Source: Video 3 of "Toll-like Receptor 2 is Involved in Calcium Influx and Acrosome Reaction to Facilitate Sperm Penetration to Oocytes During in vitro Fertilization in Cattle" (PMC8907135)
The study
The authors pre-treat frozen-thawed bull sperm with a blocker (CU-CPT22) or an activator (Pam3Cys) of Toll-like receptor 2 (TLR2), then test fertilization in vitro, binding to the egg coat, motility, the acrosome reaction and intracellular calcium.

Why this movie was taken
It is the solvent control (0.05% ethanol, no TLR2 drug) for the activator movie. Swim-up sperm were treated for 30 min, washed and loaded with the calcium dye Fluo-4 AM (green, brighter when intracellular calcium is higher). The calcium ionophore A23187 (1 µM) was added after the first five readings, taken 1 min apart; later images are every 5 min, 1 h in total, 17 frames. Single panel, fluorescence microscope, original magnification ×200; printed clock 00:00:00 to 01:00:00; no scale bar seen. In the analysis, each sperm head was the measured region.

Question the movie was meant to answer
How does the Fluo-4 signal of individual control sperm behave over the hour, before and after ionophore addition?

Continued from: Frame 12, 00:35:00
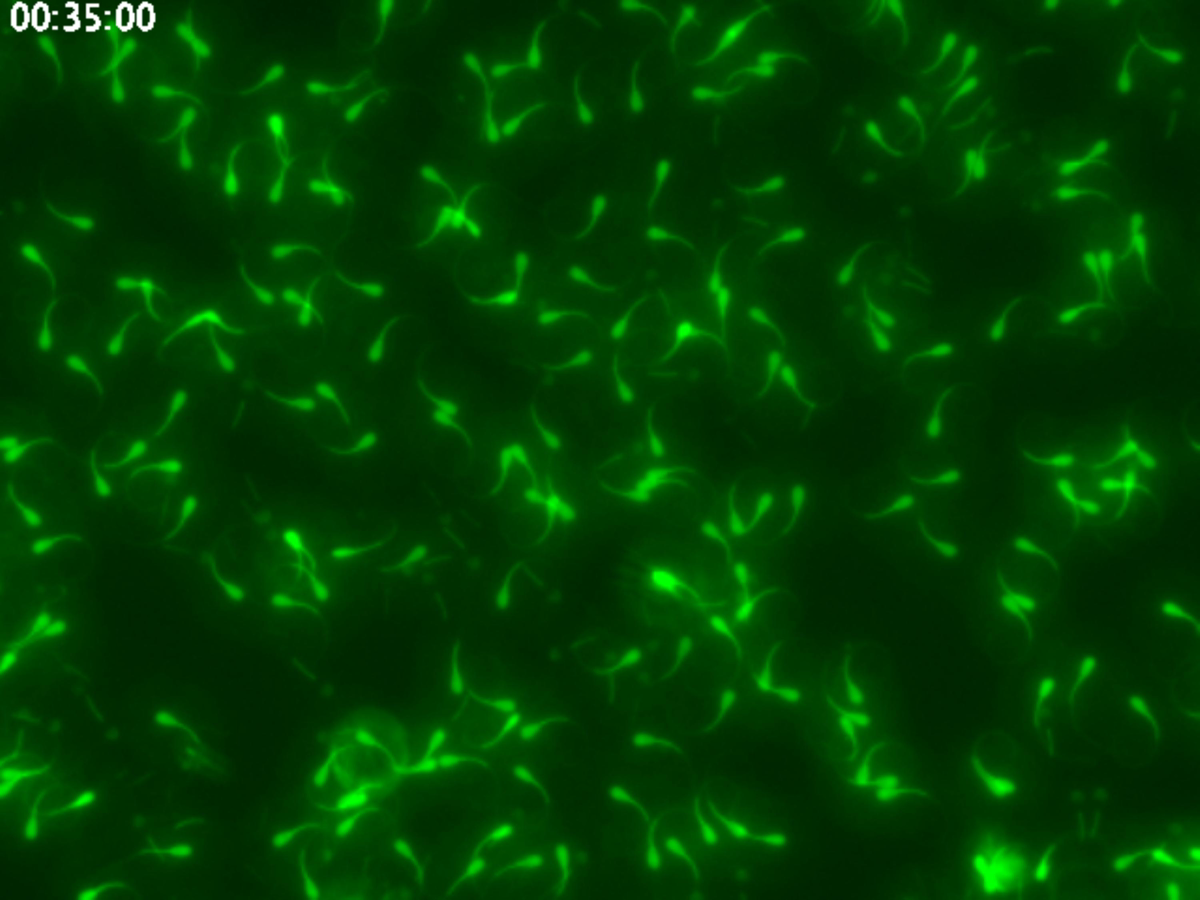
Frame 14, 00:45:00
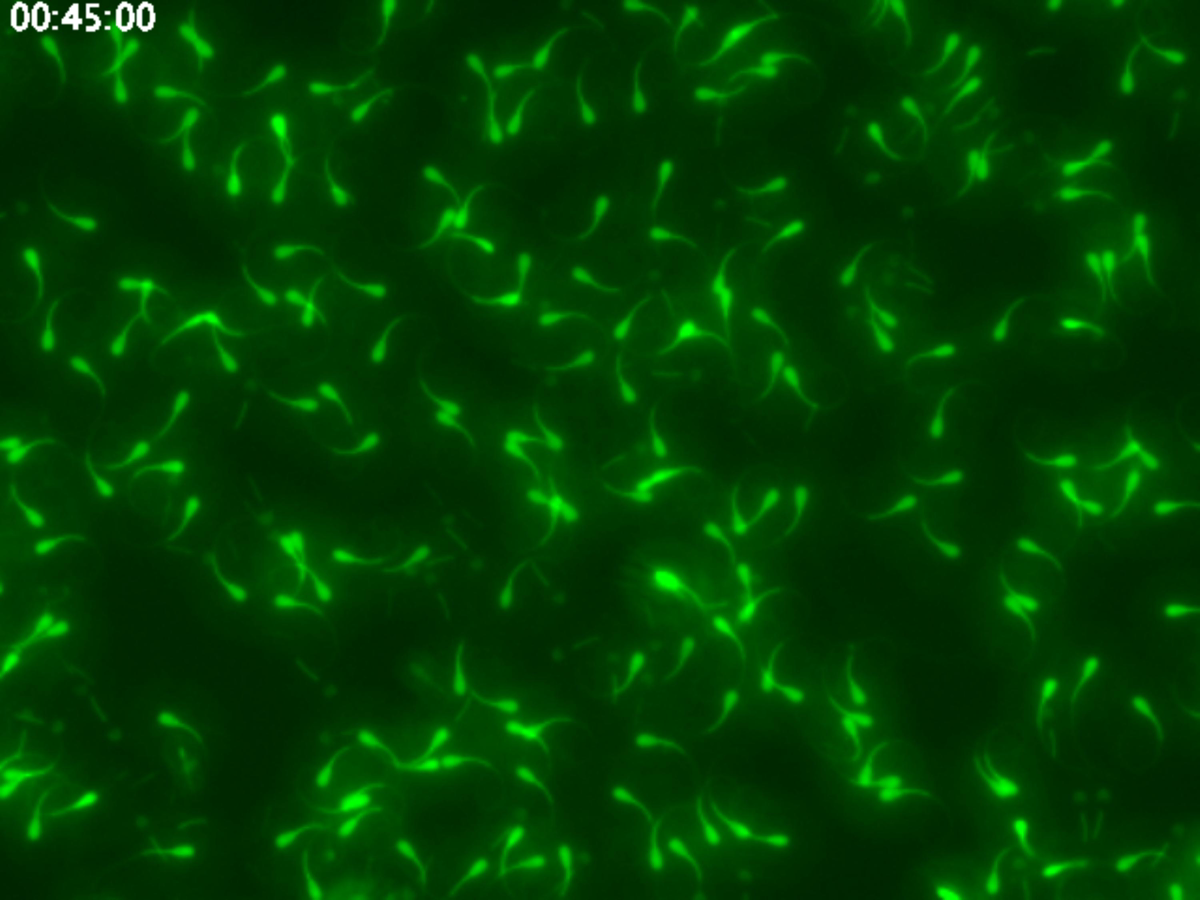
Control sperm still carry a calcium load that creeps upward about 40 minutes after the first post-ionophore reading. Settled heads gain about 7% over these ten minutes, reaching 1.6 times their first post-ionophore level, so the population shows neither recovery nor widespread loss of dye, as membrane rupture would cause. A23187 entry that still slightly exceeds export remains the likely explanation. The sperm that was losing its head signal has finished doing so: only its midpiece rod is left, unmoved, which makes dye loss likelier than a cell drifting away.

Pivoting is now clearer. Several heads stay put while their tails point in new directions, and the very bright central sperm swings one way and then back. The tails keep a similar curve as they turn, so flow around a head attached at one point fits best, though weak beating cannot be excluded at five-minute intervals. Most other cells keep their orientation.

Local brightness can come from overlap: one bright head in the lower-left group resolves into two side by side, so an unusually bright head need not hold more calcium. The large bright bodies low in the field have left or dispersed, again without a matching change in settled neighbours.

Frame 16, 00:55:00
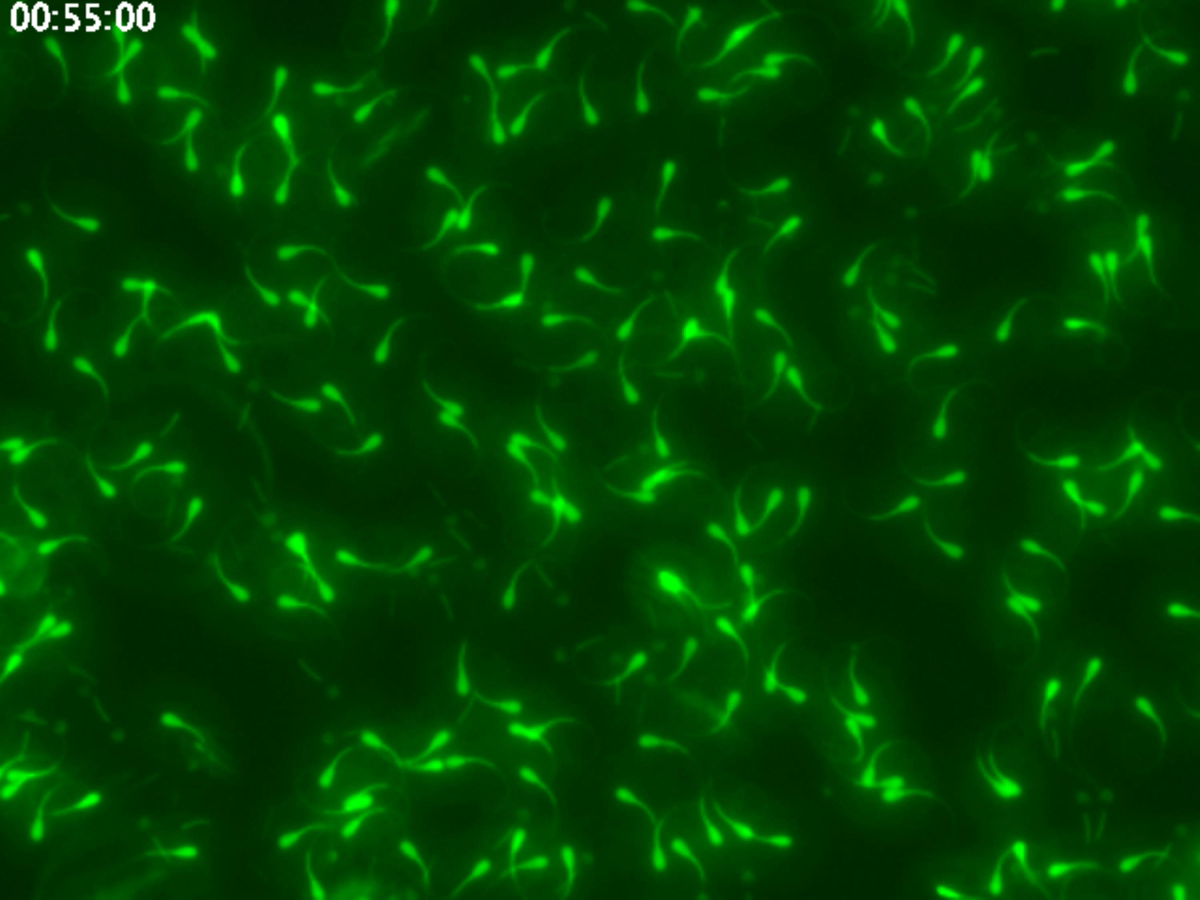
Most control sperm still hold a slowly growing calcium load about 50 minutes after the first post-ionophore reading, but another has probably lost its membrane barrier. A settled sperm in the left part of the field had a bright head and midpiece at 45 minutes, having brightened with its neighbours. By 50 minutes the head had vanished, leaving only a faint rod where its midpiece lay, and this persists at 55 minutes. Export pumps would be expected to lower the signal more gradually, so rupture and escape of Fluo-4, with some dye retained in the midpiece, fits better. This loss was complete within one reading, faster than the one between 25 and 40 minutes. Calcium overload could cause it; the rod's unchanged place and angle make a cell drifting off a faint neighbour unlikely.

Elsewhere, settled heads gain nearly a tenth since 45 minutes, so the loss is individual and does not end the population's rise. In a crossed group nearby, two overlapping sperm shift their tails across each other without either losing its signal. Two sperm in the upper field swing their tails around nearly fixed heads, again consistent with tethering, while most neighbours keep their curvature.

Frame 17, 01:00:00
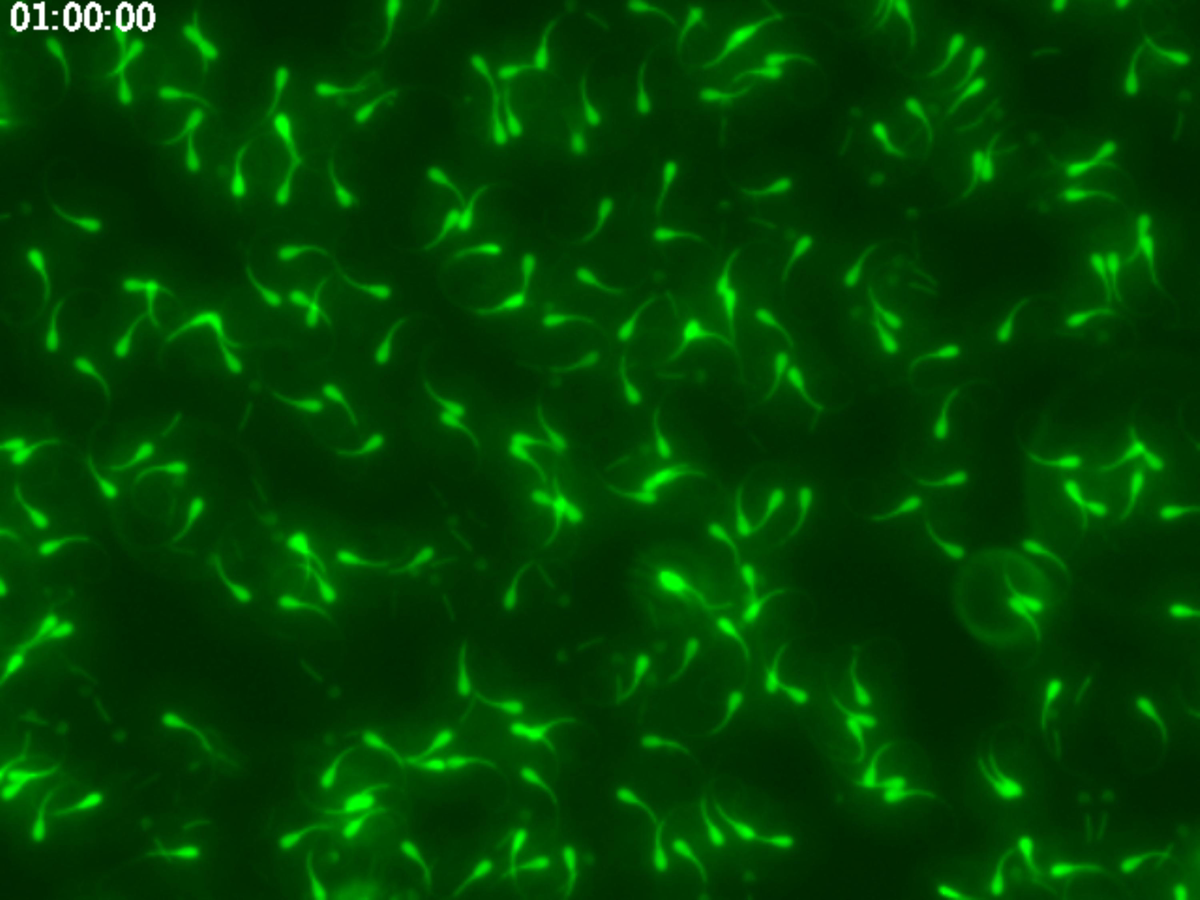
Control sperm end the hour carrying more calcium signal than they had just after ionophore. Settled heads gain only 2–3% in this last reading, but about 55 minutes after the first post-ionophore reading they stand at roughly 1.8 times that level and ten times their resting signal. At the population level, ionophore produced an abrupt rise and then a slow, decelerating climb without recovery. A23187 entry probably still slightly exceeds export; the brightest heads now clip in the image, so their last changes are hidden.

A third cell now seems to lose its dye after ionophore. A bright sperm in the lower right, which had brightened at nearly every reading, loses its head signal within one interval, leaving a faint rod along its former midpiece. This repeats the earlier losses and the look of the sperm that failed before ionophore, making membrane rupture with residual midpiece dye more convincing. Such failure remains rare and individual.

A sperm near the upper right swings its tail round a nearly fixed head, again suggesting tethering. The large ring beside a crossed pair is probably a defocused bright body; the pair itself does not brighten.

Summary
Resting sperm keep cytosolic calcium low with pumps and exchangers, while channels, chiefly CatSper in the flagellum, admit it in a regulated way. From 00:00 to 04:00 min, most of these ethanol-control heads gave weak, steady Fluo-4 signals, a few stayed bright, and some sperm swam. At least a dozen settled sperm, a few per minute, suddenly lit up at the midpiece, sometimes with the head, then faded. By 05:00, the first reading after A23187, nearly nine in ten matched settled heads had brightened, about five-fold on average; calcium entry had probably outrun export. Most sperm that had lit up earlier stayed as dim rods. The responding heads then kept climbing, ever more slowly, to about 1.8 times their 05:00 signal at 60:00, with no recovery. Many flagella kept fixed curves, so beating had apparently stopped in most cells, although some tails turned around nearly stationary heads. Three bright sperm lost their head signal, one over 25:00–40:00, one between 45:00 and 50:00 and one between 55:00 and 60:00, probably through membrane rupture.

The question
The movie answers this largely. The head signal is low and steady at 00:00–04:00, jumps by 05:00, then rises slowly to 60:00: about 1.4 times the 05:00 level at 25:00, 1.6 at 45:00 and 1.8 at the end, with nearly every tracked head rising. The field shifted by less than a head length when ionophore was added, so many heads can be followed through the addition. Swimming, drift and overlap interrupt other traces, and the one-minute gap hides the rise's kinetics. The background hardly changes, so a brightening lamp does not explain the climb. Better focus may add some: averaging over the head and its surround still gives a 1.5-fold rise. The few dim, unresponsive heads also creep up by a similar proportion, though by far fewer units, so slow dye effects cannot be excluded. Non-ratiometric dye leaves absolute calcium unknown, and this control alone shows no TLR2 effect.

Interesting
First, before ionophore, single settled sperm lit up at the midpiece, faded within a minute or two, and mostly failed to respond to A23187. Freezing damage or excitation light may break the membrane, letting calcium in and dye out. I am fairly sure these are events within stationary cells, since the heads do not move and similar events occur in other movies of the study; less sure of the cause. A flagellum that stops beating could also unmask its midpiece. Propidium iodide, varied light dose and a mitochondria-targeted sensor would test this.

Second, three calcium-loaded sperm lost their head signal, leaving midpiece rods in place that resemble the earlier failures. Calcium overload may rupture the membrane. I am fairly confident dye was lost; an acrosome marker with propidium iodide would separate rupture from acrosomal exocytosis.

Third, after ionophore most flagella stayed bent, yet some tails swung around nearly fixed heads. High calcium may lock the axoneme while flow turns tethered cells. In mouse sperm, A23187 stops motility, and removing it after ten minutes lets calcium fall and motility return (PMC5024339). High-speed imaging, controlled flow, ATP measurement and ionophore washout would distinguish passive turning, weak beating and energy loss.

